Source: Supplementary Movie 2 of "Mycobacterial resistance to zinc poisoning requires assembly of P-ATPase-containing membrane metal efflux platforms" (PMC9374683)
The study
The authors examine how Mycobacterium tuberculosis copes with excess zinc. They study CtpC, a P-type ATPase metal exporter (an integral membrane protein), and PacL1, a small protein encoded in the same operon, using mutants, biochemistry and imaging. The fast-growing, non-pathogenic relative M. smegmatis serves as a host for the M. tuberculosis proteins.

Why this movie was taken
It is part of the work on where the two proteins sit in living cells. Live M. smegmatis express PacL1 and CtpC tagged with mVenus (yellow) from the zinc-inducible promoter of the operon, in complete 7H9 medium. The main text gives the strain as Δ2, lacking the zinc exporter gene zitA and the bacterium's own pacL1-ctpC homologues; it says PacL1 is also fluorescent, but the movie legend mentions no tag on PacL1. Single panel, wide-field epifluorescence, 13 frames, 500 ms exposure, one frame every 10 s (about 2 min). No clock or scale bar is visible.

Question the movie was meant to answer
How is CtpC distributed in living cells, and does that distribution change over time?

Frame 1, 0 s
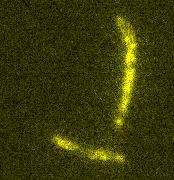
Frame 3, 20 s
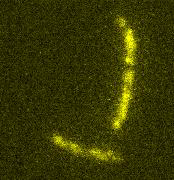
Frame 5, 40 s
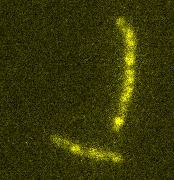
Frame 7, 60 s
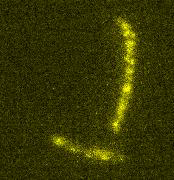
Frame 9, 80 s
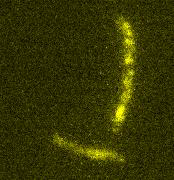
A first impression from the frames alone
CtpC patchiness is a fast, reversible fluctuation; a small number of mobile multi-molecule clusters could produce it without any assembly or disassembly. In the frames, CtpC patches form, fade and reappear between 10 s frames in both rods while the cells stay almost still. Local gains occur beside losses although total signal falls. From established knowledge, many independently diffusing single molecules should give a nearly smooth profile, so strong second-to-second unevenness implies few independent carriers or an active organiser. My inference is that CtpC travels in relatively few bright, mobile assemblies. A 'patch' may then be a chance crowding of assemblies, blurred by the 500 ms exposure, and not a structure that assembles. The alternative is true reversible clustering, perhaps through PacL1. The two models predict different statistics, and the background settles neither.

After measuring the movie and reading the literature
Flickering zinc-pump patches: real, but not necessarily clusters
In both filmed cells (2 of 2, in the one CtpC movie) the bright patches of the zinc pump rearrange within ten seconds, and chance crowding of many small moving units could produce a flicker of that size, although some uneven pattern persists and the movie cannot tell crowding from true assembly.

CtpC, the zinc pump, appears as uneven patches along two almost still rods. The first reader said the patches come and go between 10 s frames and proposed that a few bright mobile assemblies, meeting by chance, produce this. The controls that would decide it (fixed cells, a monomeric membrane protein, fast imaging) do not exist as movies, so the cause stays untested.

The flicker itself is real in 2 of 2 rods. Axial intensity varies by 22–25% around each rod's mean; an unmoving cell with the movie's own noise gives 6–7.5%, at most 9% with one-pixel jitter. Interleaved pixels agree (r = 0.89–0.93). Focus is unlikely, since patch contrast does not co-vary between rods. Residual correlation after 10 s is 0.09 and -0.03. Yet turnover is not total: both rods keep a persistent uneven pattern above the simulated limit (0.098 and 0.111 against 0.058 and 0.062). PacL1 and Rv1488 also rearrange.

The interpretation is half right. Independent carriers without assembly reproduce the size of the flicker, but not the persistent pattern. 'Few and bright' does not follow: if all light is mobile and carriers equal, about 250–290 and 130–165 units fit, each giving perhaps 31–54 photoelectrons (inferred). These are upper limits; with a smooth background, 12–70 brighter units fit as well. Other tests do not settle it. Skewness favours many units in the long rod and few in the short one. Bleaching, which should tell single from multiple fluorophores, fits both. Blinking of fixed emitters is disfavoured.

The paper reports 'dynamic spots' of CtpC and says motion prevented live co-localization. Fixed M. tuberculosis shows CtpC and PacL1 in the same foci (Fig. 3), and both proteins run near 1.05–1.24 MDa (Fig. 6e). That gel speaks for multi-molecule carriers, as the reader thought, and against lone pumps; it does not say how many carriers make one visible patch. I found no turnover time, unit count or crowding alternative there. The nearest paper, the group's follow-up, describes mobile small clusters and a diffusing pool for PacL2 and CtpG; a review calls PacL1/CtpC clusters highly mobile. Mobile E. coli respiratory patches are older.

So mobility is known. What is left is a modest caution from two rods: a CtpC patch in a dim frame may be momentary crowding of small complexes and need not be an assembled platform.

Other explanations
1. The reader's strong form: about 10–30 bright multi-molecule carriers over a smooth pool (about 28%). For: 12–30-unit models give CV near that observed; about 1.1 MDa complexes; discrete moving PacL1 foci; follow-up with about 12.5 PacL2 clusters per cell and nearly as many CtpG clusters, <20% of CtpG clustered. Against: predicted skew 0.40–0.70 (SD about 0.1) in the long rod, observed 0.09; the short rod's 0.61 fits this rival better than many units (0.12–0.33, SD 0.14–0.19). So the rods split 1:1 on this test.
2. True reversible clustering through PacL1 (about 20%; may coexist). For: PacL1–CtpC interaction; persistent pattern in 2 of 2 rods; PacL molecules both confined in clusters and moving between them. Against: not needed for the amplitude; no assembly event can be followed at 10 s. PacL1 loss also lowers CtpC, so is no clean test.
3. Noise, drift, focus, bleaching (about 3%): null at most 0.09 against 0.22–0.25; contrast not shared between rods.
4. Blinking of stationary emitters (about 3%): simulated now; randomly placed fixed emitters give static CV about equal to dynamic CV (0.27 vs 0.28; 0.29 vs 0.32), whereas observed static is 0.10–0.18 against dynamic 0.22–0.25. Disfavoured, not excluded in the short rod.

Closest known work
Nearest: PMC13043812 (EMBO J 2026; opened by keyword passages), follow-up on the same system: large immobile and small mobile PacL2–CtpG clusters by video; about 12.5 PacL2 clusters per cell holding about 60% of molecules; <20% of CtpG clustered; sptPALM of PacL 70% immobile, 30% mobile. Same: mobile clusters plus a diffusing pool. Differs: CtpG/PacL2, not CtpC; no chance-crowding test found in the passages read.
PMC13460109 (review 2026; passages opened): PacL1/CtpC clusters 'highly mobile'; PacL exchange with a diffusible pool.
PMC4082705 (E. coli OXPHOS; passages opened): mobile 300–500 nm patches, random movement, bleach recovery about 10 s, possibly made of smaller droplets.
PMC4928834, PMC4276291: abstracts only.
Left as new: only the statistical upper limit on CtpC carriers and the caution that patches may be crowding, from two rods.

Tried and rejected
Bleaching test of carrier size: late/early fluctuation ratio 1.60 and 1.58; many-fluorophore carriers predict 1.10 [0.68–1.81] and 1.07 [0.48–2.17], single-fluorophore carriers 1.32 [0.76–2.18] and 1.14 [0.59–2.38]. Slightly nearer single, but inside both; undecided.
Skewness as a counter: N = 2027 versus 33 in the two rods; unstable, weak evidence only.
Shift-tolerant matching: best correlation 0.2–0.3 at 10 s, 0.14–0.17 at 60 s; no rigid shift explains the change.
Patch width: CtpC 2.1–2.7 px against Rv1488 1.4–1.7; not used, processing differs between movies.
My formula gives fewer units for the short rod (129) than the forward model in a check (about 170 by interpolation); a wider blur in a check gives about 145. The 'similar unit brightness' is therefore approximate, and n = 2.
Background controls for the short rod were raised, perhaps by haze. A registration call failed; centroids and the jitter null were used instead.

